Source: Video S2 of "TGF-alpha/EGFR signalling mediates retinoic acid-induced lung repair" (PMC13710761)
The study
The authors ask how retinoic acid (RA), a vitamin A metabolite, acts in lung repair. They use mouse lung slices and cultured human lung endothelial and epithelial cells, and test whether signals pass from endothelium to epithelium.

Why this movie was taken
It is the vehicle control (ethanol, no RA) for a companion movie of cells given 10 µM RA; the pair was used to choose times for RNA collection. Primary human pulmonary microvascular endothelial cells (HPMECs), serum-starved for 24 h, were seeded on growth factor-reduced Matrigel in an angiogenesis slide (4750 cells per well stated) and kept at 37 °C, 5% CO2. Single panel, greyscale transmitted light, with no fluorescent marker; Zeiss Axio Observer widefield microscope, 10×/0.30 objective. One image every 20 min; imaging is stated to last 4 h, but the printed clock in this file runs from 40 to 200 min. Scale bar 200 µm. The paper does not explain the uneven grey shading of the background.

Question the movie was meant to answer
How do the shape, position and arrangement of vehicle-treated endothelial cells on Matrigel change over time, if at all, and when?

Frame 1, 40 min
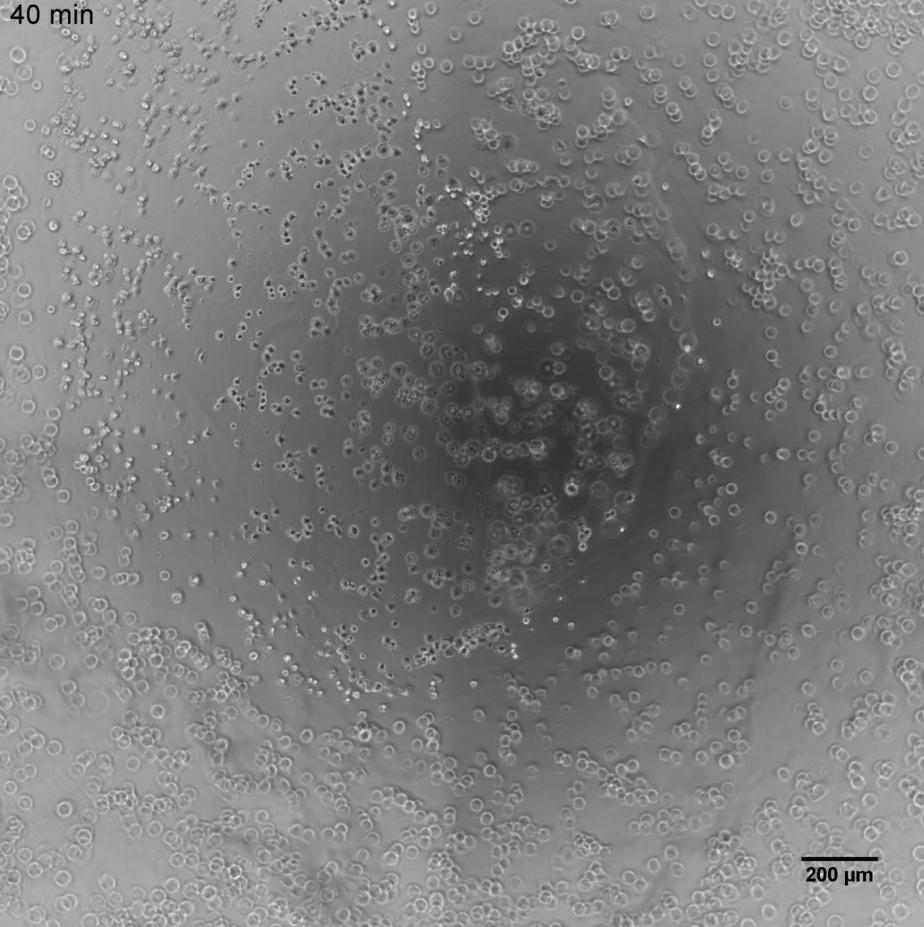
These are primary endothelial cells from human lung microvessels, resting on Matrigel, a soft basement-membrane gel rich in laminin and collagen IV. In other work, endothelial cells grip such gels through integrins, extend actin-driven protrusions and pull on the matrix with actomyosin. The resulting strain and protrusions help neighbours find one another, and VE-cadherin contacts then hold them in cords that enclose cell-free spaces. In other Matrigel cultures this takes a few hours, with only a limited role for division (PMC6834294). Here the cells receive only ethanol, so the movie will show what serum-starved cells do on the gel without added RA, as the baseline for the treated wells.

At 40 min the cells are still in an early attachment state. Nearly all are rounded and lie singly, in small clumps or in short rows, with no connected network. A few on the near flank already taper or touch in short chains, so gripping has probably begun there, although this contrast cannot show adhesions. Most short rows probably reflect how cells settled, since their members remain round. Cells come into focus as compact bodies in some regions and blur into rings in others, probably because the gel surface is uneven, so ring size should not be read as spreading. A faint curved edge already borders the crowded centre.

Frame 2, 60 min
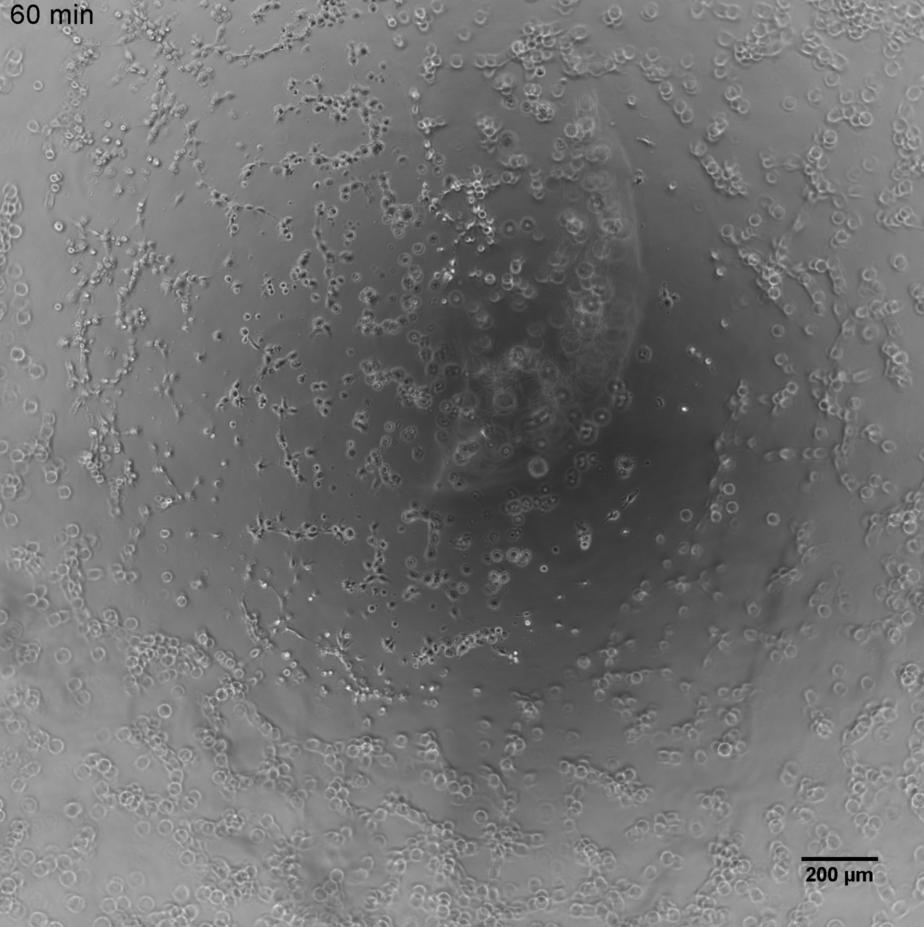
The endothelial cells have switched from resting on the gel to gripping it and joining up. Within 20 min many scattered round cells, most clearly where the gel surface is in focus, have become angular or spindle-shaped and drawn into branching chains, with thin extensions bridging neighbours and barer gel between them. This is too fast for division to explain, so existing cells are probably protruding, pulling and holding on where they meet; VE-cadherin junctions likely stabilise those contacts but cannot be seen here. The change is uneven: chains also appear on the far flank, while many cells in the lower region are still round, though more clustered.

Near the centre, a faint curved edge has moved inward by about 140 µm on its far side, and the lower limit of the blurred crowd inside it has withdrawn by nearly 300 µm, leaving sparse gel behind. Collective traction may be dragging a loose gel layer, but passive slipping or settling of the gel is equally possible.

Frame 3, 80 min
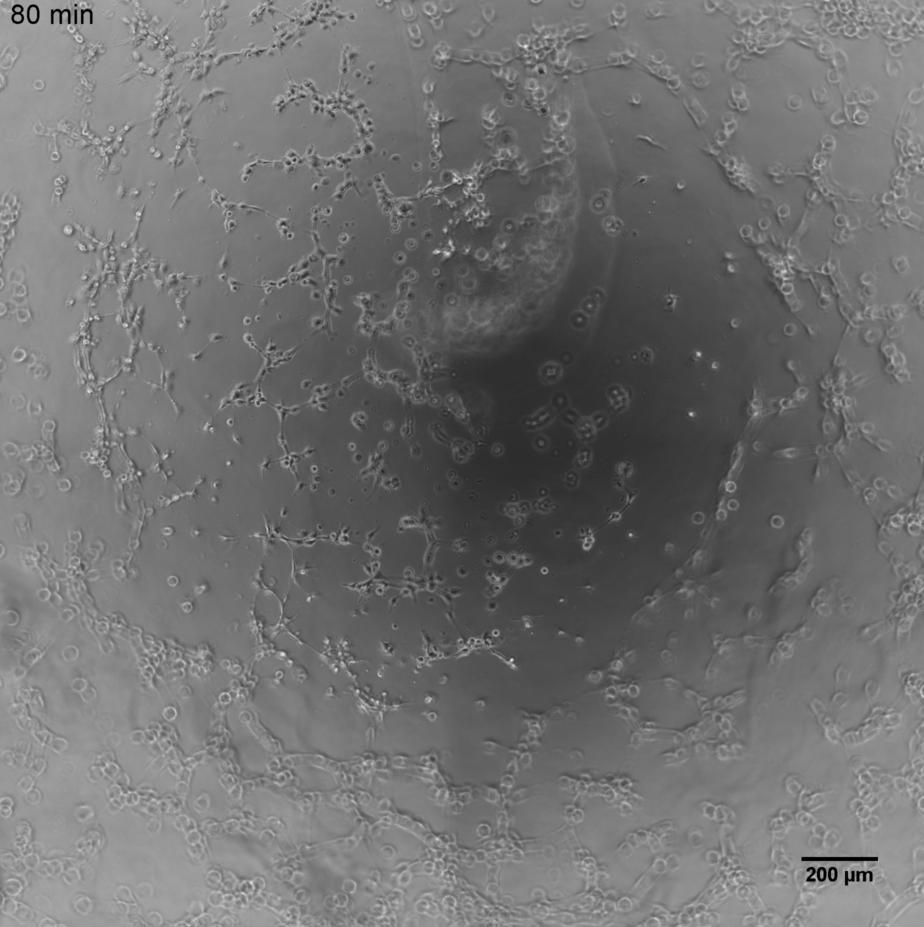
The endothelial cells are turning loose chains into a network of cords, and the regions that lagged are catching up. Along the far flank, scattered cells have lined up into a long, nearly continuous cord of stretched cells, and in the lower region round clusters are now linked by straight bridges around barer spaces. Fewer single cells lie between cords, so cells are probably being recruited by protrusion and pulling. The straight bridges suggest tension, though force is not measured. Round cells at the margins show that joining remains uneven.

Near the centre, the crowded mass has contracted further: its lower border has withdrawn by roughly 350 µm, leaving sparse clusters and short rows behind, while a fainter edge lingers beside it. Chains on the near flank barely shifted, so the whole gel is not sliding. Cell traction gathering a loose, cell-laden layer now seems more likely, although local gel detachment could contribute. All this occurs without added RA.

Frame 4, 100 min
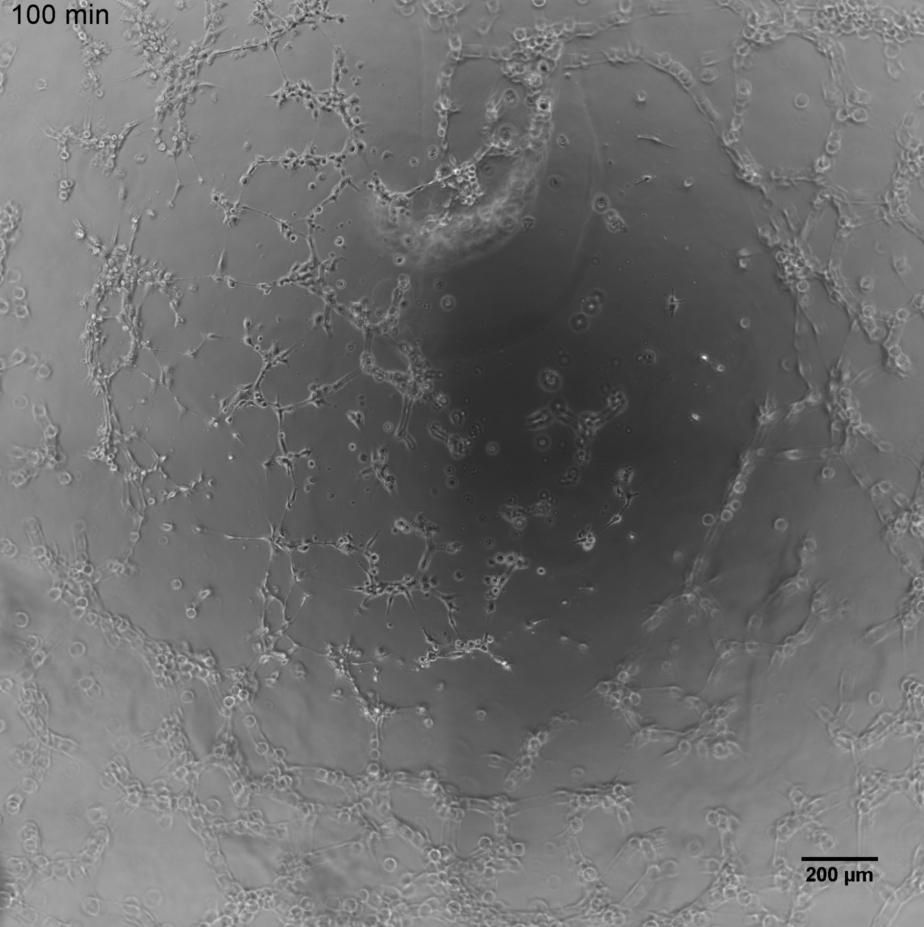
The endothelial cells are now closing cords into meshes. On the far flank, neighbouring cords have joined around a large, almost cell-free space, and their cells are more tightly aligned. On the near flank, gaps between chains have been bridged, and bodies are gathering at branch points linked by thin, straight extensions. Clusters near the centre have merged into a short three-armed cord. Isolated cells on the sparse gel stay unlinked, one already spindle-shaped, so elongation alone does not build cords.

The gel itself is probably being dragged. Far-flank nodes shift outward by about 25–35 µm, and round, unlinked cells beside them travel about 20–25 µm the same way, whereas a cell in the middle of the sparse gel moves only about 5 µm.

The crowded mass keeps contracting the opposite way, but more slowly: its lower border withdrew about 230 µm, against 350 µm before. At over 10 µm/min, this far exceeds usual endothelial crawling, so a cohesive layer is probably recoiling with its cells. Its fainter companion edge also moved inward past cells that stayed put, suggesting a layer separate from the gel holding them. Whether traction or passive release drives it remains open.

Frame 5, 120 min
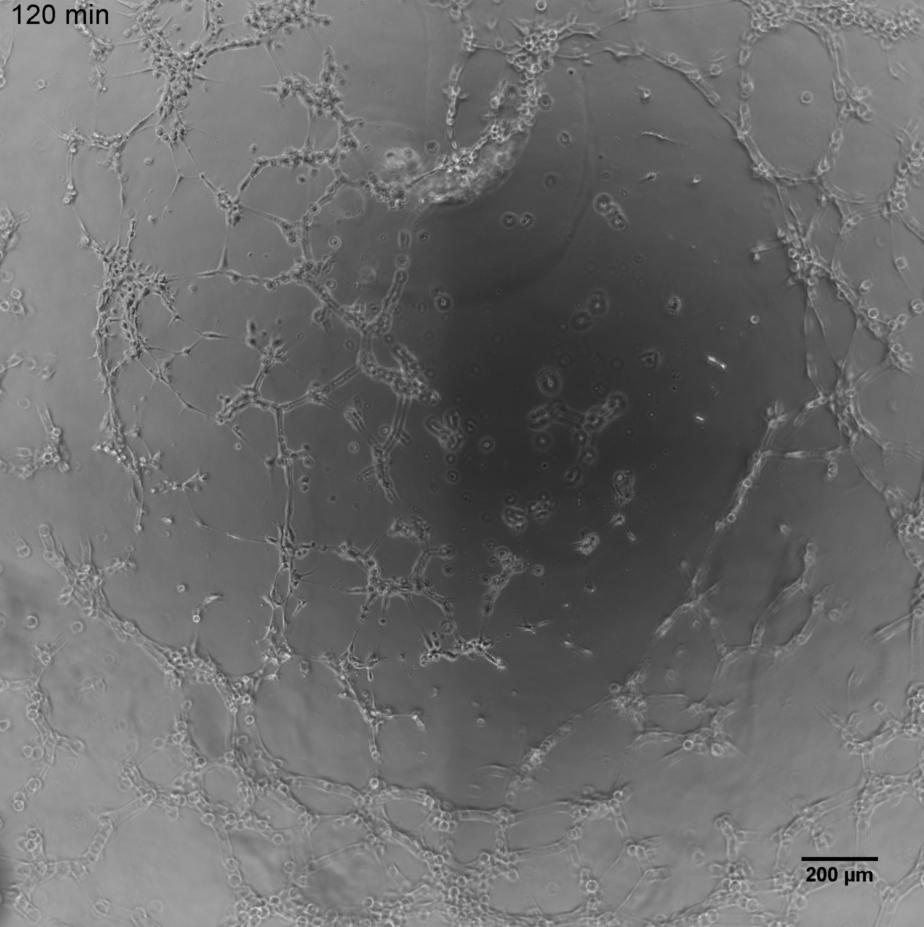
The endothelial cells are now consolidating the network: cords tighten and thicken while fewer loose cells remain between them. On the near flank, separate clusters have joined into a long, straight cord, and toward the lower far side a cord now bridges the gap to a formerly isolated cluster, closing off more of the bare gel. Straightening and packing together suggest that actomyosin tension is being carried across cell contacts, though neither can be seen here.

The cells stranded on the sparse gel behave differently. The three-armed cord stays in place, one pair has elongated, and a spiky single cell and a nearby branched cluster have become more compact. Their protrusions are therefore reversible, probably because they found no neighbour to hold.

The crowded mass is still slowing: its lower border withdrew about 160 µm and now lies close against the cord within it, leaving a few round cells behind. This decelerating recoil fits a layer approaching its limit, but does not separate active pulling from passive release.

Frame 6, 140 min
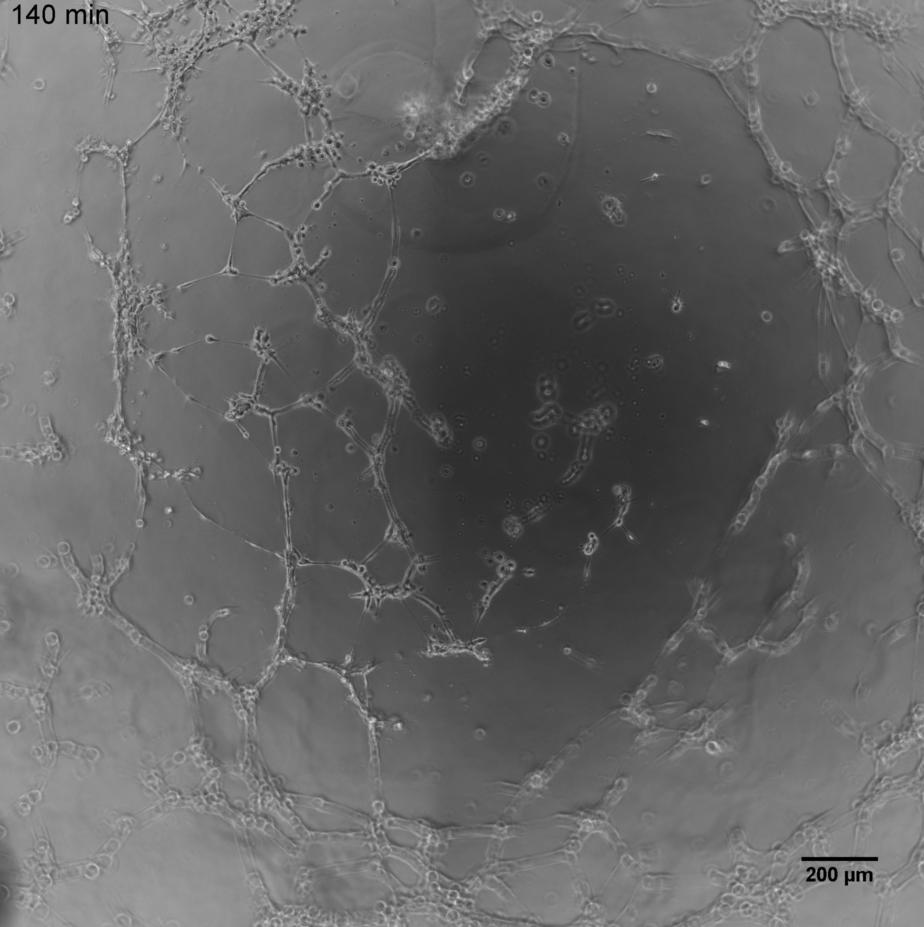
The endothelial network is now being drawn outward around the bare centre, and one main cord is giving way. Far-flank nodes shift outward by about 40–50 µm and the lower cord by nearly 60 µm, while a cell in the middle of the sparse gel barely moves. The two parts of the long far-flank cord separate until only a faint wisp spans roughly 150 µm between them, probably because tension exceeds what its thin middle can hold, though force is not measured. In other Matrigel cultures, narrow strands likewise break and retract, letting holes merge (PMC6834294).

On the near flank, links still form: a hanging chain joins the cords below it to close a mesh, and a separate cluster now ends a straight bridge from the main cord. A chain of rounded cells has become a thin, straight strand tied to a junction beside the crowded mass, as if stretched. One fine thread, however, no longer reaches the flank cluster, and the three-armed cord's left arm draws toward a neighbouring cell as its link thins.

The mass withdrew by another 120–160 µm and its companion edge by about 150 µm, while the cord along the mass straightened. The image tiling shifts here, as it does in the RA well, so this step may exceed 20 min and its rates are uncertain.

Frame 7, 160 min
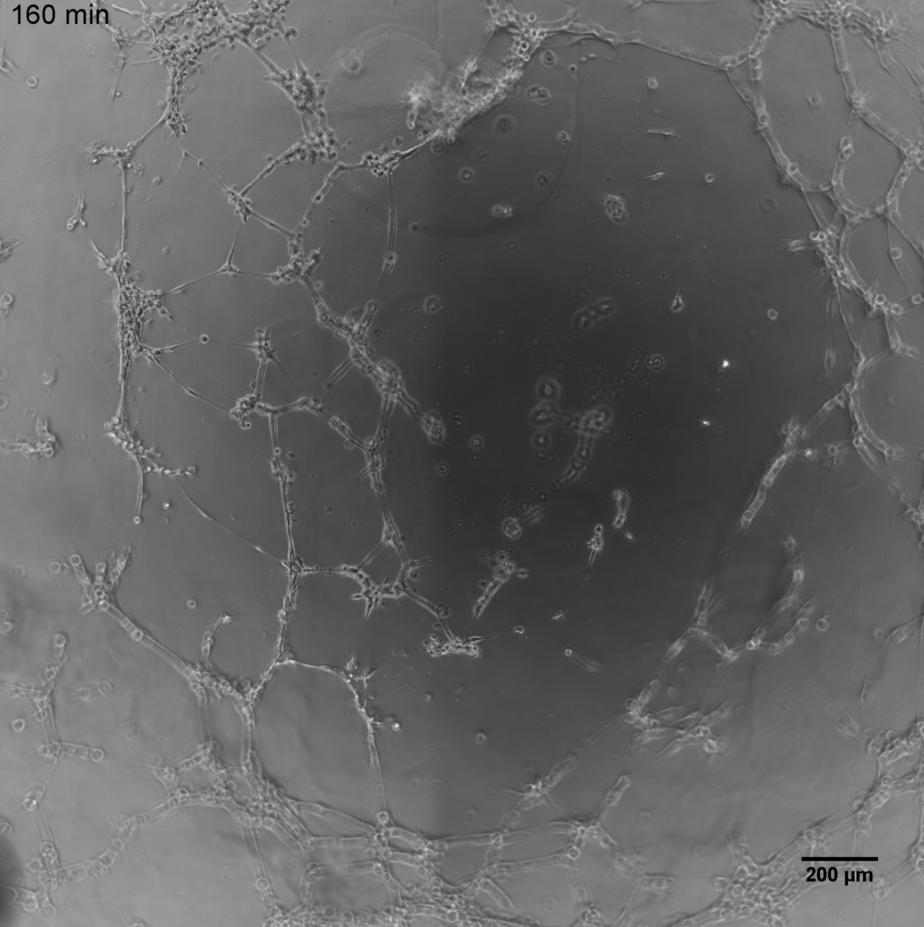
The endothelial cells are still rewiring the network, swapping, closing or dropping single links. The far-flank cord is now fully parted: the wisp is gone, a gap of about 180 µm separates its ends, and the upper end has become blunt and compact, as if the cells there had retracted. Far-flank nodes shift outward by only about 15–25 µm, so the drag on that side is easing.

On the near flank, a free-ended cord has grown or been drawn across to the next junction, closing a mesh below the crowded mass. Further down, one cord has become continuous, while the diagonal link beside it ends free, short of the cord it had nearly touched. The fine thread to the flank cluster is restored, so lost contacts can be remade. By contrast, the strand beneath the crowded mass has parted at its lower end: its last cell and a stub from the cord below face each other across a gap with only a faint thread, probably under competing tension.

On the sparse gel, two neighbouring cells have merged into one elongated cluster, and a thin chain has separated into compact cells. Contact is still made only over short distances.

The mass edge and its companion each moved only about 30–45 µm, so the recoil is nearly spent.

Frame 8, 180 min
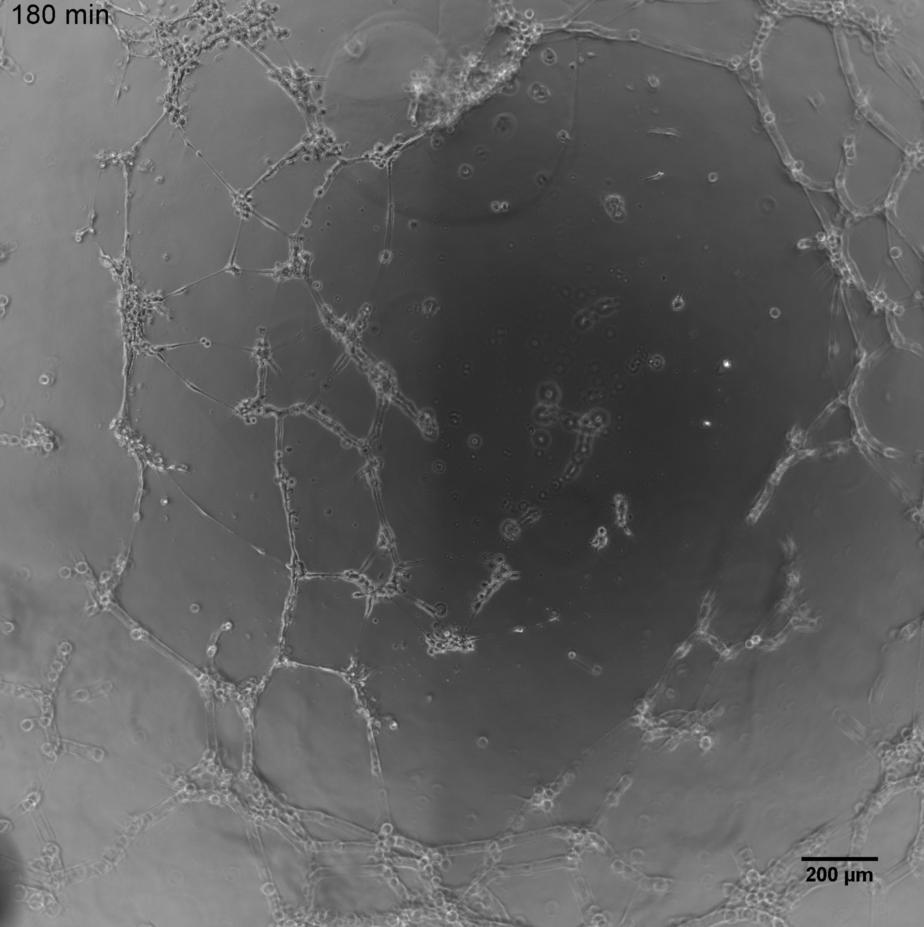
The endothelial cells are now drawing material into existing nodes and cords, and they make few new connections. The remaining meshes on both flanks keep their layout. Toward the lower near side, a small loop of cells has folded into a compact node on a straighter cord. In the lower far region, however, chains have shortened into compact clusters, leaving only thin links or gaps. One cord descending to the lower network also thins at its lower end. Actomyosin tension is probably concentrating cells at nodes and stretching weak links, though cells could also be leaving those links by migrating.

The strand beneath the crowded mass now ends in a rounded cell with only a faint thread beyond, consistent with failing anchorage. On the sparse gel, small groups compact without building cords.

The mass edge and its companion moved only tens of micrometres, so the large recoil remains nearly spent, while the cells inside look denser and probably piled up.

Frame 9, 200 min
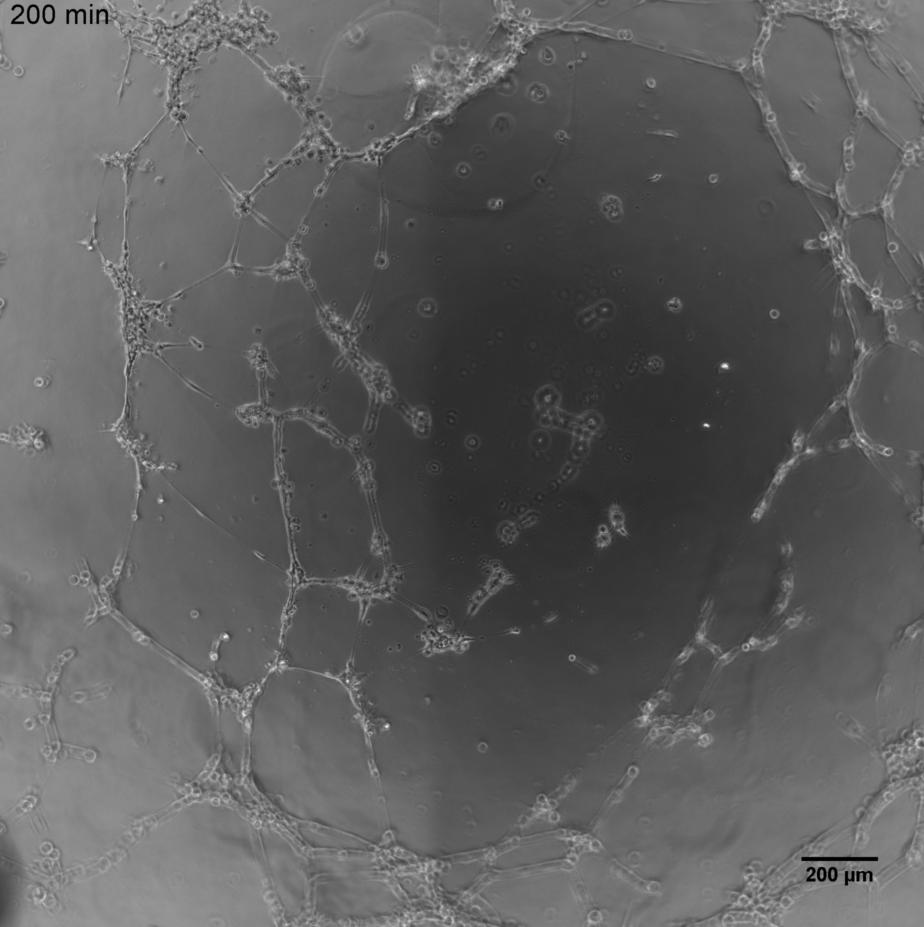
The endothelial cells are coarsening the network: they keep most remaining cords, lose some links inside them, and fold small loops into nodes. On the near flank, the thick cord below the crowded mass has parted from the junction beneath it, opening the mesh beside it toward the bare gel, and the diagonal stub on that mesh's other side has shortened. A cell reaching out from the flank cluster has lost its thread to an inner cluster, and a cord at the lower near margin has snapped, leaving a gap between its ends. Further down, a small ring of cells has nearly closed up into a compact node; its thread to the cord below is clearer, and its thin bridge to the once-isolated spiky cluster persists. Actomyosin tension probably breaks weak contacts while protrusions capture neighbours within reach, though neither is measured here.

The strand beneath the mass may be regaining its anchorage: a protrusion from the cord below has lengthened toward its rounded end, with a faint thread between them.

The mass edge is nearly still, and the far-flank nodes shift by less than 10 µm. Overall, these vehicle-treated cells formed their network mostly between 40 and 120 min, then remodelled it, so cord assembly here needed no added RA.

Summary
Endothelial cells from human lung microvessels organise themselves on Matrigel by gripping it, protruding and joining neighbours. Tension in cells and gel probably then draws them into cords, although adhesions, junctions and force are not visible here. At 40 min nearly all cells are round and scattered. By 60 min many have elongated into chains. By 80 min cords span both flanks, and between 100 and 120 min they close into meshes. This is too fast to need division, so existing cells are being rearranged. From 120 to 200 min the cells coarsen the network: cords straighten, nodes compact, small loops collapse and some links break while others reform. The long far-flank cord is thin but continuous at 120 min, reduced to a wisp at 140 min and fully parted by 160 min. Near the centre, a cell-laden layer recoils quickly, slows and ends along a taut cord, while the far-flank network shifts outward by about 130–150 µm between 80 and 200 min. The bare area therefore opens on both sides, and the few cells left in it stay in small clusters.

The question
The movie answers the question for this well over the printed clock, 40 to 200 min. Vehicle-treated cells change shape, position and arrangement: they elongate by 60 min, form cords by 80 min and meshes by 100–120 min, then remodel more slowly. The 40, 80 and 120 min frames show assembly, while 160 and 200 min show coarsening and local breakage without wholesale collapse. Assembly therefore needed no added RA. By eye the companion RA well also goes from round cells at 40 min to chains at 60 min and meshes by 100 min, but one well each cannot show whether RA speeds, strengthens or prevents any step. The image tiling shifts between 120 and 140 min in both wells and the scene changes more than in nearby steps. With 4 h of imaging stated, that interval may be longer than 20 min, so later times are less certain. Attachment before 40 min is unseen, and the recoiling central layer makes whole-field measurements unreliable.

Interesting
First, a cell-laden layer near the centre recoils over hundreds of micrometres one way, while far-flank cords move outward the other way. Round, unlinked cells beside those cords travel with them, and a cell in the middle of the bare area hardly moves, so the gel surface is probably dragged too. In other Matrigel cultures, contractile cells open holes with cells and local matrix moving together, and blebbistatin slows this in carcinoma cells (PMC6834294). I am confident of the movement, not its cause; passive release of loose gel is possible. Beads in the gel, cell-free wells and blebbistatin would separate these.

Second, the long far-flank cord parts between 120 and 160 min as its two parts are drawn away from each other, while cords beside it survive. Tension exceeding junction or matrix anchorage is likely, but cells migrating out of the link is possible. Faster imaging with labelled VE-cadherin and actin, plus laser cutting to measure recoil, would test this.

Third, cells on the sparse gel elongate, retract and compact without building long cords, whereas isolated clusters near cords join them. This suggests a limited distance for contact or matrix signalling, and in other Matrigel cultures low seeding density likewise leaves isolated clusters (PMC6834294). I am moderately sure of the pattern, but local gel differences could explain it. Seeding at graded densities with traction mapping would test it.

